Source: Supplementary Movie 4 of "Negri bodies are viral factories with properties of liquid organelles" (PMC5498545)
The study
Rabies virus forms inclusions called Negri bodies in the cytoplasm of the cells it infects, and viral transcription and replication take place in them. The authors use live imaging, photobleaching and drugs to study the physical nature of these inclusions and how they behave over time.

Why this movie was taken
It tests the response of the inclusions to a sudden osmotic change. BSR cells (a clone of BHK-21 hamster kidney cells) are infected with a recombinant rabies virus whose P protein is fused to mCherry. The single grey channel shows P-mCherry, which is concentrated in Negri bodies and also present in the cytosol. The shock, culture medium diluted 5 times in water, is applied about 5 min after the movie starts (clock about 18:05). Widefield epifluorescence, 63x objective, 37 °C. The printed clock gives time after infection, from 18:00:00 to 18:20:15 (h:min:s), about 5 s per frame over 244 frames. Scale bar 15 µm.

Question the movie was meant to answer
Do the P-mCherry inclusions change after a hypotonic shock, and if so, how and when?

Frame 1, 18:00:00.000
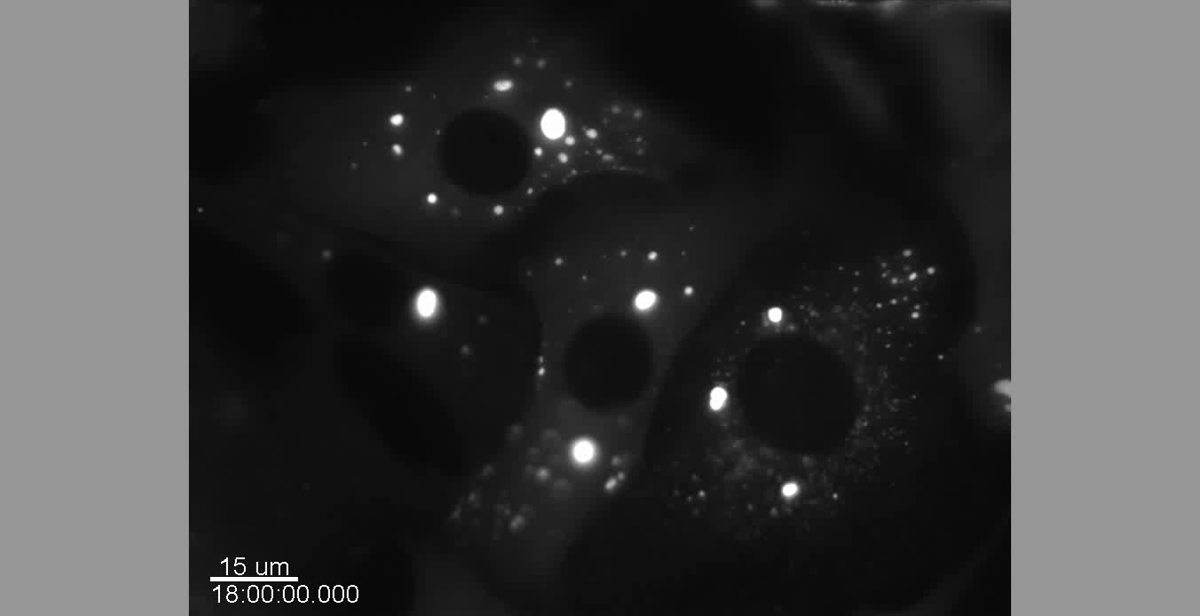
These BSR cells are 18 h into infection, and the virus has set up its factories: each clearly infected cell holds one to a few large Negri bodies a few micrometres across, plus many smaller P-mCherry puncta. P is the polymerase cofactor and also chaperones newly made N, so it concentrates where viral RNA is transcribed and replicated. A second pool of P fills the cytosol as a dim haze, and the nuclei stand out as round, P-poor areas.

The large bodies are compact and round to oval, with sharp edges and no outline of a membrane that this label could show. One beside the nucleus of the right-hand cell is two-lobed, perhaps two inclusions touching or merging; a single frame cannot say. The fine puncta may be small inclusions or viral ribonucleoproteins, known from other work to leave Negri bodies. The largest bodies are saturated, so their size and edges are more informative than their brightness.

This is the baseline before the shock. Diluted medium should drive water into the cells, swelling them and diluting proteins and salts. If weak, reversible interactions hold P in the inclusions, they could dissolve into the cytosol; a solid or tightly bound structure should persist or merely swell.

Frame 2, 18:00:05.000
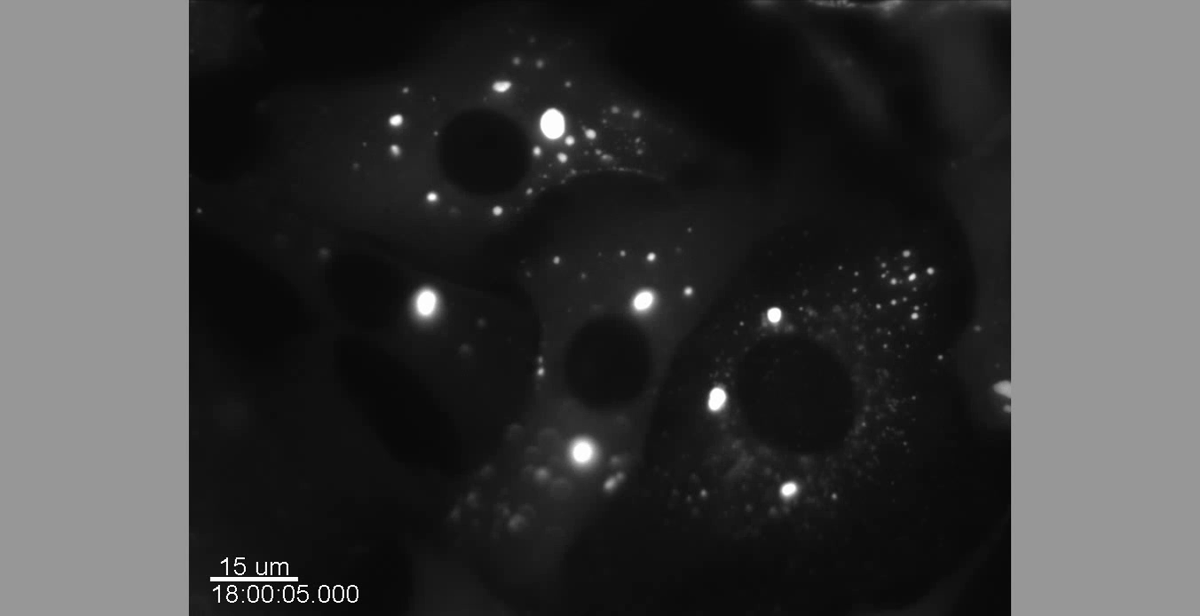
The infected cells are still in their resting state, about five minutes before the shock: the large Negri bodies keep their number, place and compact shape, P stays divided between inclusions and cytosol as before, and the nuclei keep their size. Five seconds without change says only that the inclusions are stable over this short stretch. P molecules could still be exchanging with the cytosol, and steady fluorescence would not reveal it.

The one hint of activity is the two-lobed inclusion beside the nucleus of the right-hand cell, whose notch looks shallower and whose outline is closer to a single oval. Two liquid-like bodies that had just touched would round up this way under surface tension, but a small focus change or a slight turn of the pair could also hide the notch, so fusion remains a guess until later frames show whether the smoother outline lasts.

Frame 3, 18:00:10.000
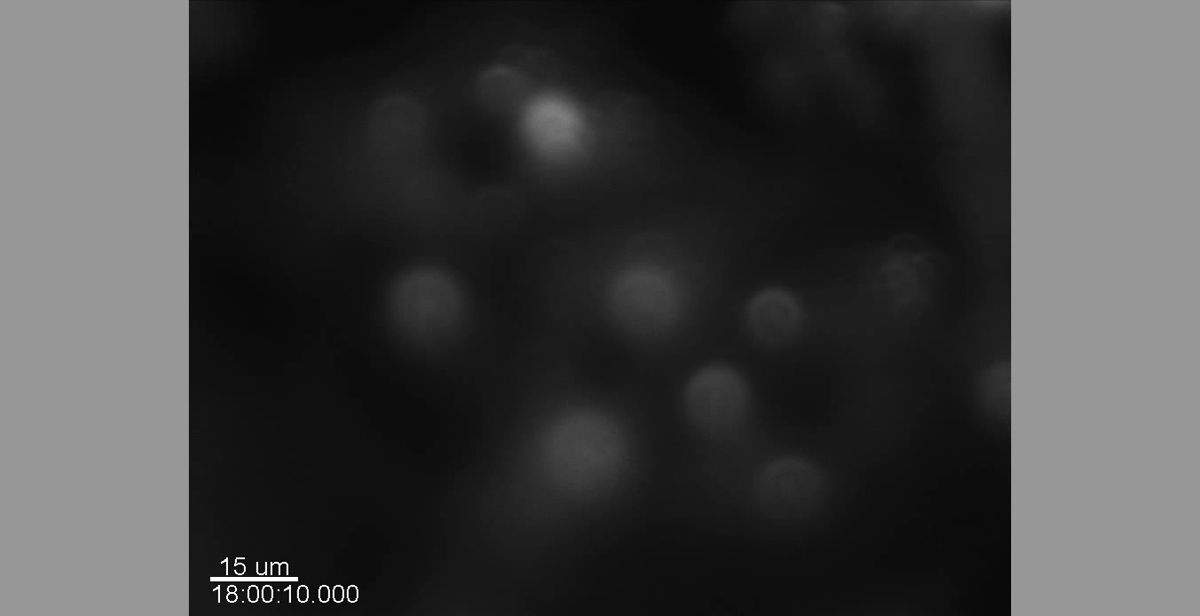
The Negri bodies have probably not changed: this frame is out of focus, and it comes almost five minutes before the shock. Each large inclusion now appears as a broad, dim disc, some with a faint rim, centred where the compact body sat five seconds earlier. The small puncta and the edges of the nuclei blur away at the same moment in every cell.

Real dissolution would release P into the cytosol, raising the haze between inclusions while the nuclear outlines stayed sharp. Real swelling would hardly widen every inclusion several-fold within five seconds, in cells that have had no osmotic stimulus. Neither the loss of puncta nor the larger discs therefore says anything about how P is held in the inclusions.

The inclusions have at least kept their positions. The possible fusion beside the right-hand cell's nucleus cannot be judged here, and focus drift becomes a more likely reason for its shallower notch.

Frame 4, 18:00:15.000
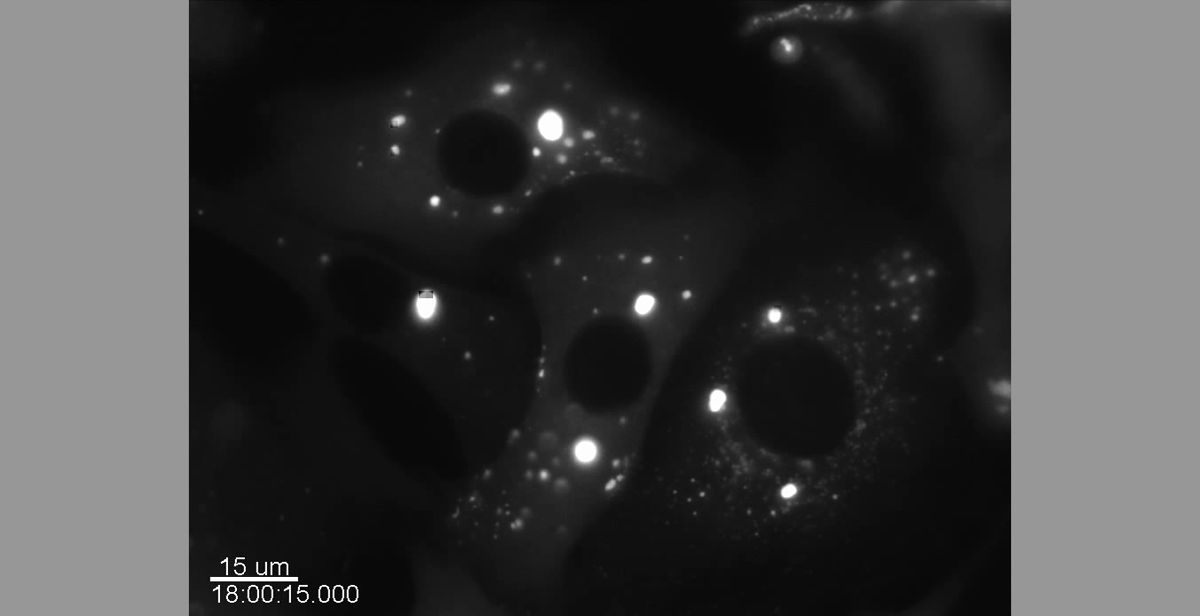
The Negri bodies were intact all along: with focus restored, every large inclusion is again compact and sharp-edged at its earlier position, and the small puncta and P-poor nuclei have returned with it. This confirms that the previous frame showed defocus, since inclusions that had dissolved would be unlikely to re-form within five seconds at the same sites and sizes. P is still split between dense inclusions and a dim cytosolic pool, so the cells remain at their pre-shock baseline.

The inclusion beside the right-hand cell's nucleus still has a broad lobe and a narrower one with a slight waist. It has not rounded into a single smooth body, so completed fusion is not supported; it may be two inclusions merging slowly, or simply touching or overlapping. The square-edged dark patch on the left-hand cell's large inclusion is an image artefact, not a cavity in the viral factory.

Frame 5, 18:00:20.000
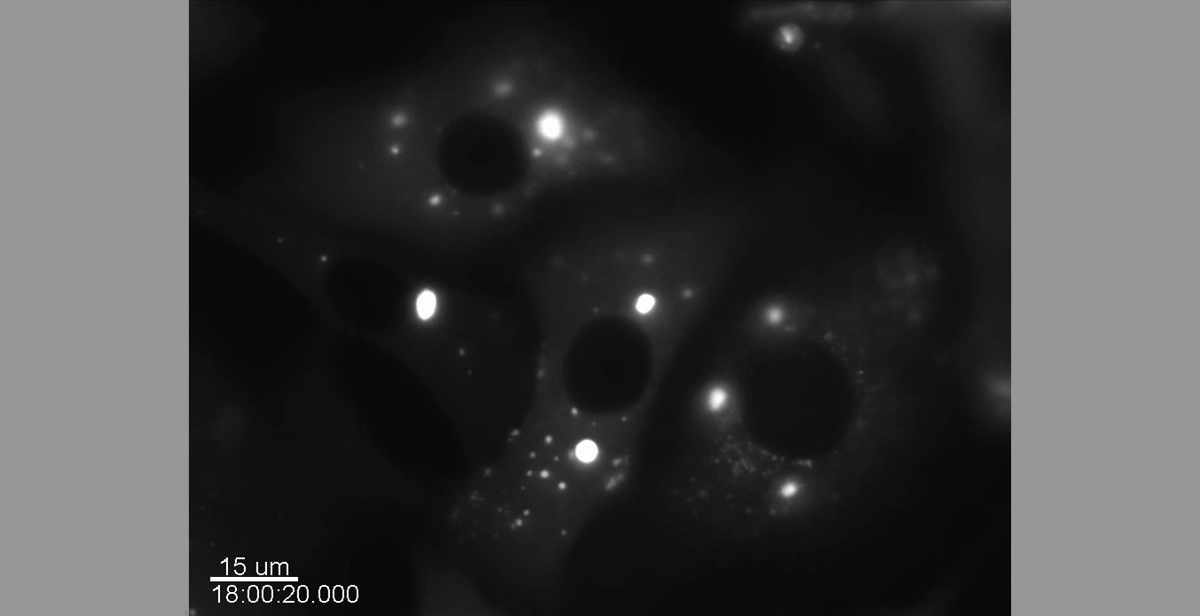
The infected cells are still at their unshocked baseline, and the Negri bodies hold their places. The focal plane has shifted, which reveals that the inclusions lie at different depths in the cytoplasm. Those in the upper and right-hand cells blur, while the large bodies of the central and left-hand cells stay sharp. A uniform loss of P from the inclusions would not spare some cells in this way.

In the central cell, a cluster of small inclusions around the lower large body now resolves into round spots about 1 µm or less across. Faint, broader discs already marked several of these sites five seconds ago, so these inclusions have come into focus rather than newly formed. Their roundness would suit small liquid droplets, but spots this close to the resolution limit look round whatever their material.

The left-hand cell's large inclusion is now a complete smooth oval, in line with the earlier dark patch being an artefact. The two-lobed body is too blurred to judge.

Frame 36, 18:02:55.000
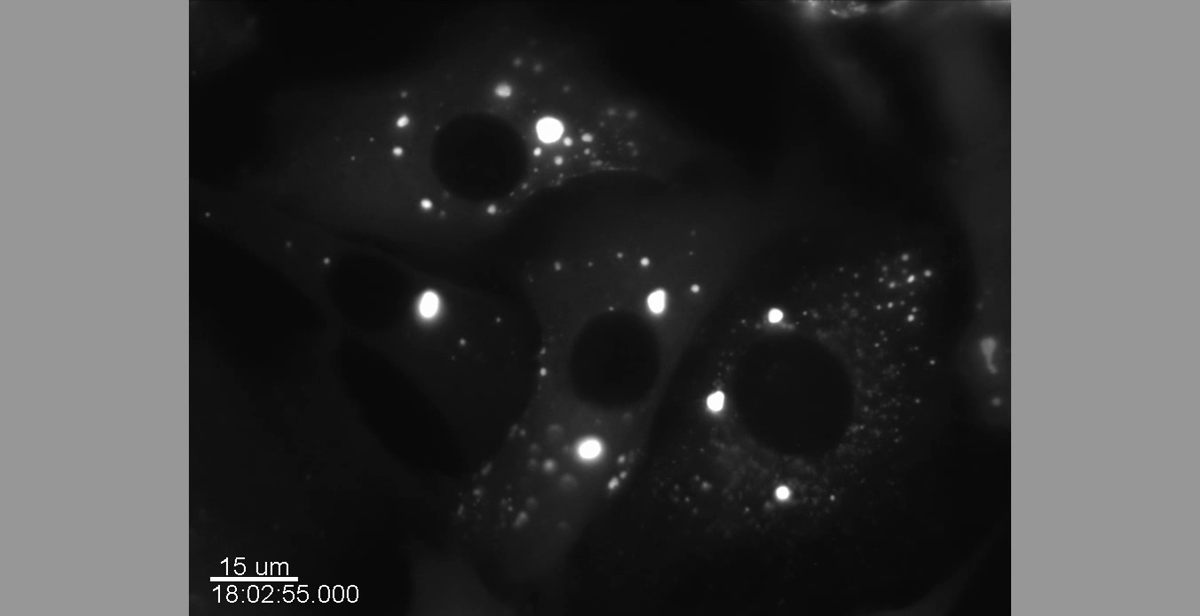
The infected cells remain unshocked, and no Negri body is lost over these two and a half minutes. P stays concentrated in the inclusions without an obvious rise in the cytosolic pool, and the nuclei keep their size. The many puncta that sharpen in the upper and right-hand cells are not new factories: they emerge gradually as faint blurs come into focus, while the cluster low in the central cell blurs into discs.

Some large inclusions are not static, however. In the central cell, the one above the nucleus shifts by 1–2 µm and goes from a tilted oval through a broad, tapered form to a more upright oval, as the nucleus also shifts slightly. The lower body becomes broader than it is tall. Cytoplasmic forces may be deforming soft inclusions, but rotation or a changing focal plane through irregular bodies could contribute.

The body beside the right-hand nucleus is still uneven in outline, so rapid fusion and rounding remain unsupported.

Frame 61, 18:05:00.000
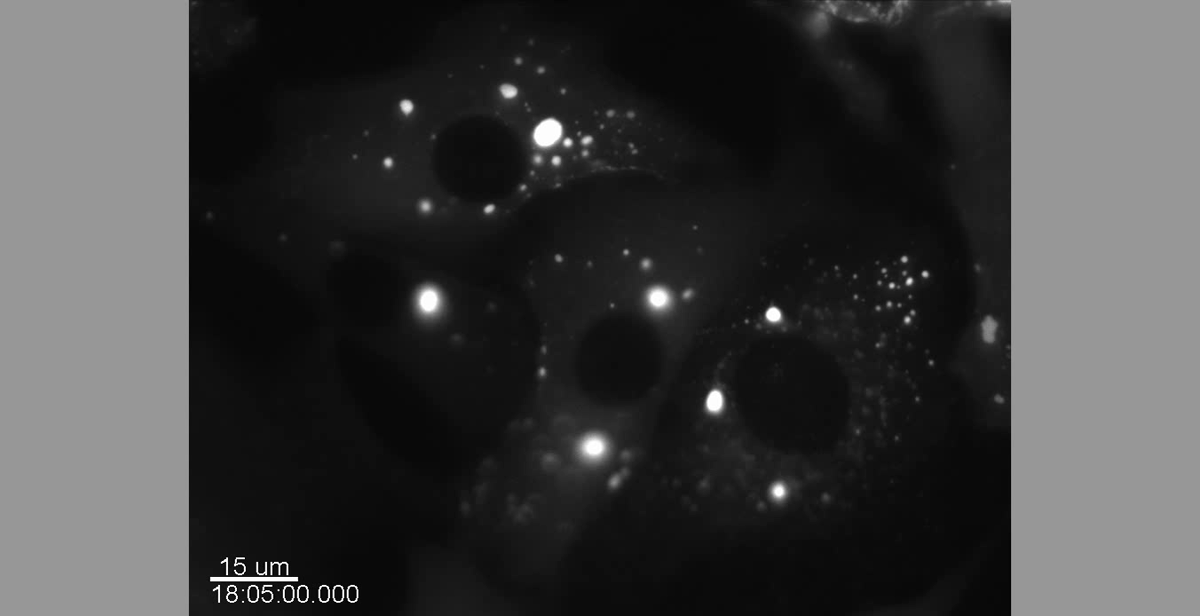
The viral factories are behaving like soft bodies that can stretch and merge, even before the shock takes effect. In the upper cell, on the side of the nucleus away from its large Negri body, two small inclusions start 4–5 µm apart. From about 18:03:45 the larger one lengthens into a lobed string about 3.5 µm long, either stretched by cytoplasmic forces or resolving into bodies that had been stacked in depth. Its near end meets the smaller inclusion at about 18:04:20, the far end is drawn in, and by now the cluster is one compact, nearly round body. Contact followed by rounding within about 40 s is what liquid droplets would do under surface tension, though stacking in depth cannot be fully excluded.

The body beside the right-hand cell's nucleus has lost its uneven outline and stays a smooth, egg-shaped oval for roughly a minute while in focus. Slow relaxation is therefore more plausible than I judged earlier, although rotation could also smooth its profile.

Large inclusions persist, the nuclei have not swollen, and cytosolic P shows no clear rise, so no osmotic response is visible yet. The halos and fading puncta in the central and left-hand cells fit focus drift, not dissolution.

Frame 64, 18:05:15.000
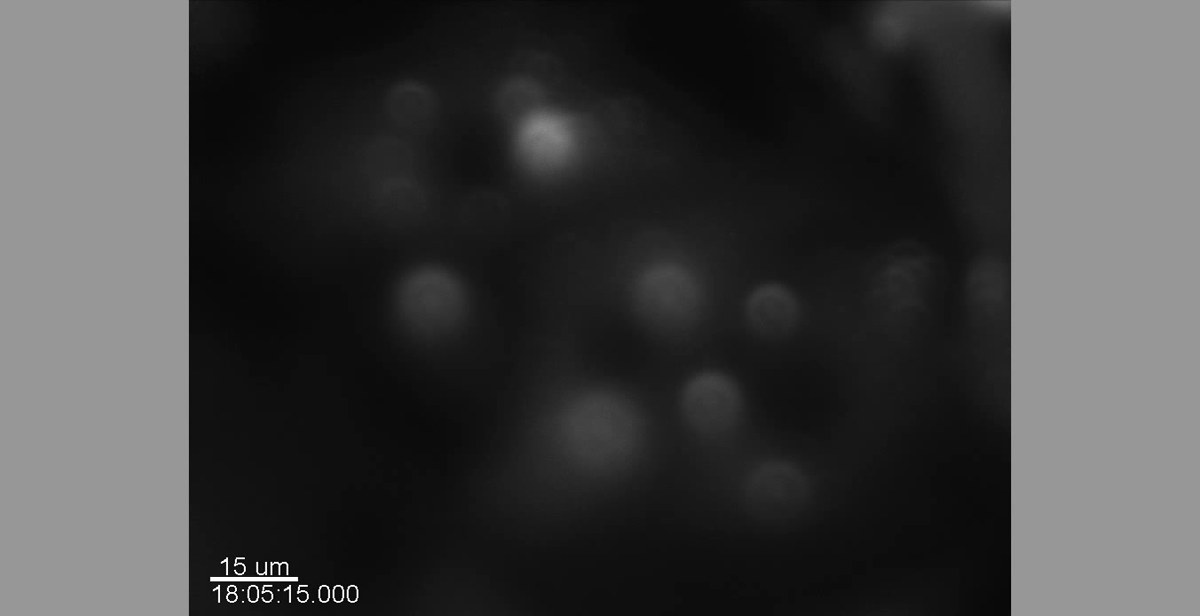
The cells are entering the hypotonic shock, but the large Negri bodies have not yet responded. At 18:05:10, about five seconds in, the inclusions are still compact and P-rich, and the nuclei are not enlarged. The large discs that replace them at 18:05:15 are centred on the same inclusions, while puncta and nuclear edges blur in every cell at once. That is defocus, as at 18:00:10, probably from adding diluted medium. The discs carry about as much P signal above the cytosol as in that earlier blur, so the large inclusions have probably kept their P so far.

The more informative step is just before this. Between 18:05:00 and 18:05:05, inclusions move by different amounts, some by 2–3 µm and others by less than 0.5 µm, then stay almost still for the next five seconds. The upper cell's large body becomes tapered, and a small neighbour beneath it is no longer separate, so they may have fused or overlapped, while the left-hand oval looks rounder. Uneven shifts argue against simple stage movement; a mechanical disturbance or an unmarked pause in recording seems likelier than osmotic swelling.

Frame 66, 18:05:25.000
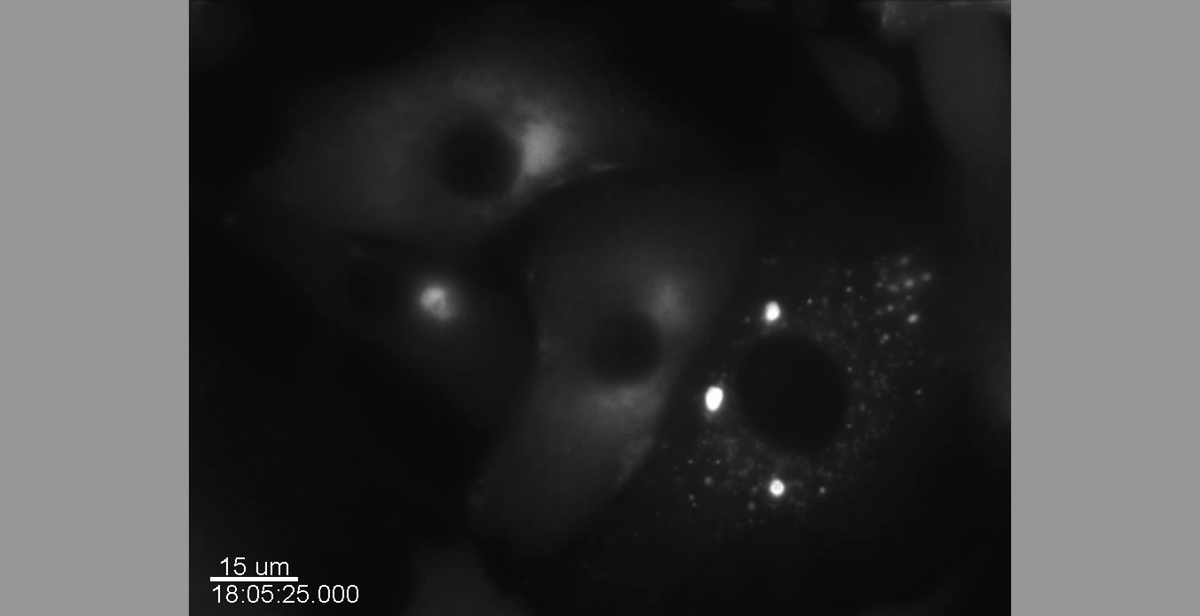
The Negri bodies are dissolving in some of the cells, and P is escaping into their cytosol within about 20 s of the shock. The central cell goes first: both its large bodies are already soft clouds by 18:05:20 and fade further. In the upper cell, the large inclusion turns ragged by 18:05:20, then spreads into a cloud beside the nucleus, and the small inclusions around that nucleus disappear. Cytosolic P rises around sharply outlined nuclei, which is what release predicts and defocus or bleaching does not. P still fills each cell's outline, so it has not obviously leaked out.

The left-hand inclusion is becoming uneven, while the right-hand cell keeps its large bodies and puncta. Its nucleus is not clearly larger, so its swelling may lag, or its inclusions may lie further from their dissolution threshold.

Such rapid loss suggests that weak, reversible contacts hold P in place. Incoming water probably dilutes P and its partners and reduces crowding. Falling salt is a less likely cause by itself, because purified P forms droplets when crowded at low salt and loses them as salt rises (PMC9767369).

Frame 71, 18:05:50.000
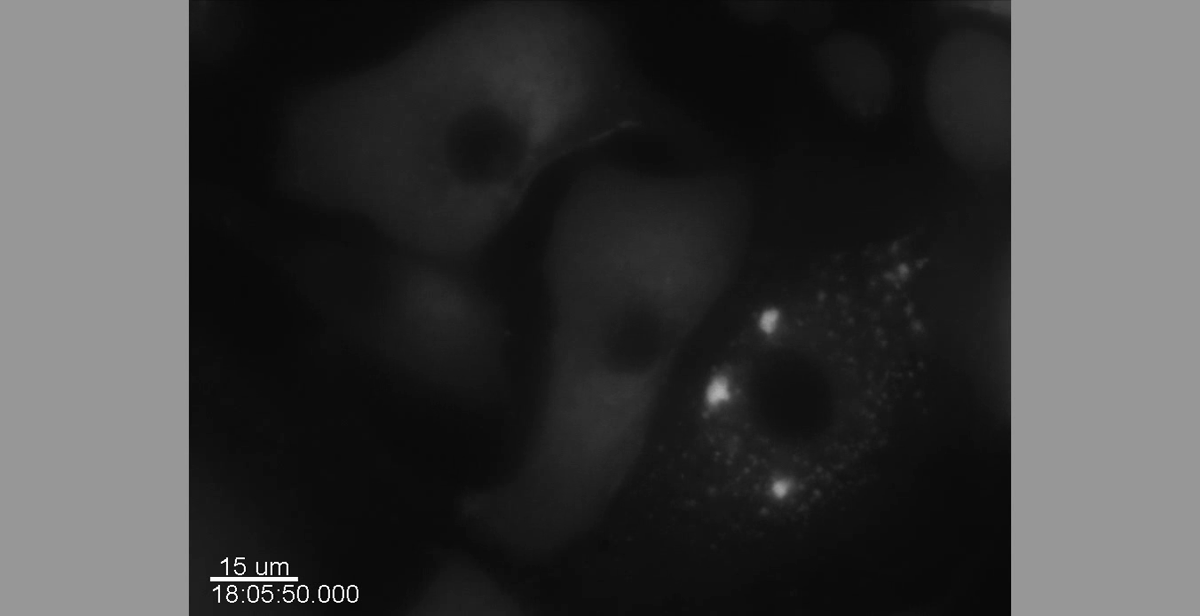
The dissolution is spreading from cell to cell, and the right-hand cell is now joining in. The left-hand inclusion breaks into a ragged cloud and is only a faint haze by about 18:05:45. In the upper and central cells, the P clouds even out until the cytosol is nearly uniform, as expected if freed P diffuses through the cytoplasm.

From about 18:05:35, the right-hand cell's large bodies lose brightness and turn lumpy and broader, with fragments around them. This is the ragged stage seen earlier in the upper cell, so this cell is delayed rather than resistant. Its fine puncta persist, perhaps because some are viral ribonucleoproteins, held together by tighter N–RNA binding.

The upper and central cells also draw in their edges, widening the dark gap between them. They are probably rounding up and thickening as water enters. Greater thickness would add out-of-focus P signal over the nuclei, which look fainter and, in the right-hand cell, smaller; true nuclear shrinkage or P entry cannot be inferred.

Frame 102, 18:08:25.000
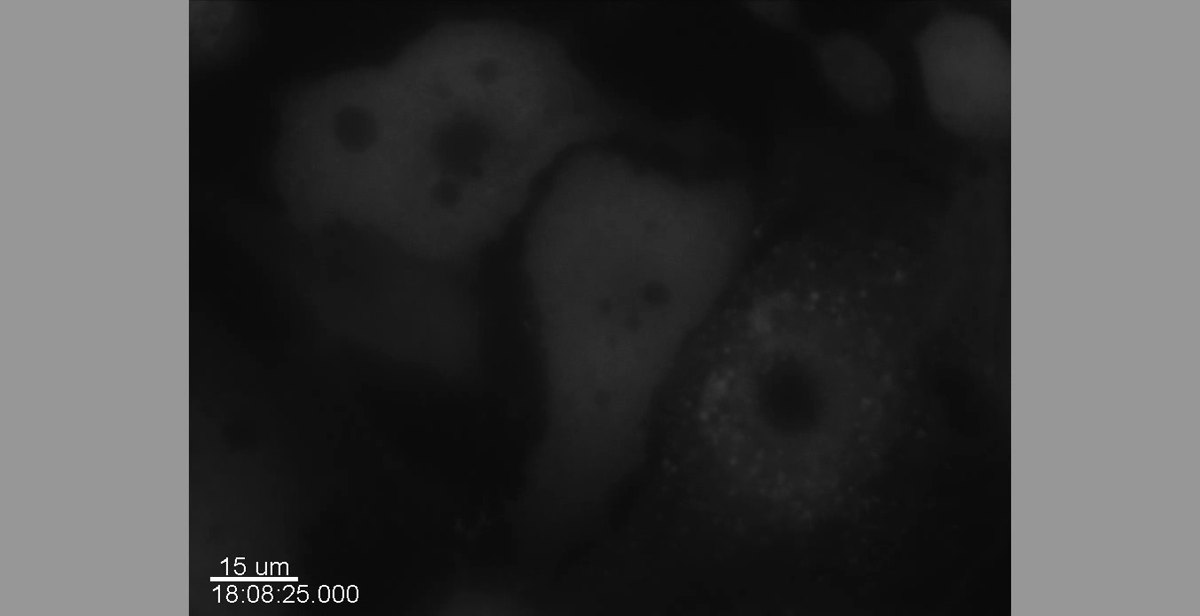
The right-hand cell now loses its large bodies too, so by about 18:06:40 no cell in view keeps a compact one. Its three bodies fade and loosen into granular clouds by 18:06:15, then soften into haze, roughly a minute after they first turned ragged. P disperses less completely here than in the upper and central cells: at least one body, beside the nucleus on the side toward the upper cell, leaves a diffuse P-rich patch at its old site, still about a fifth brighter than the surrounding cytosol at 18:08:25. Fine puncta also remain, though dimmer, so some P stays in structures that resist the shock, possibly viral ribonucleoproteins; focus loss may explain part of the dimming.

From about 18:07:10 the upper cell, and then the central cell, form round P-free spaces that grow, the largest to about 7 µm across. They resemble the vacuole-like dilations, lined by internalised plasma membrane, that other cells form after hypotonic stress (PMC9655878); without a membrane marker this is a guess. P-rich cytosol surrounds them, so they are not inclusions returning. The central nucleus has lost its outline, probably beneath thicker or shifted cytoplasm, although P entry cannot be excluded. No inclusions have visibly re-formed.

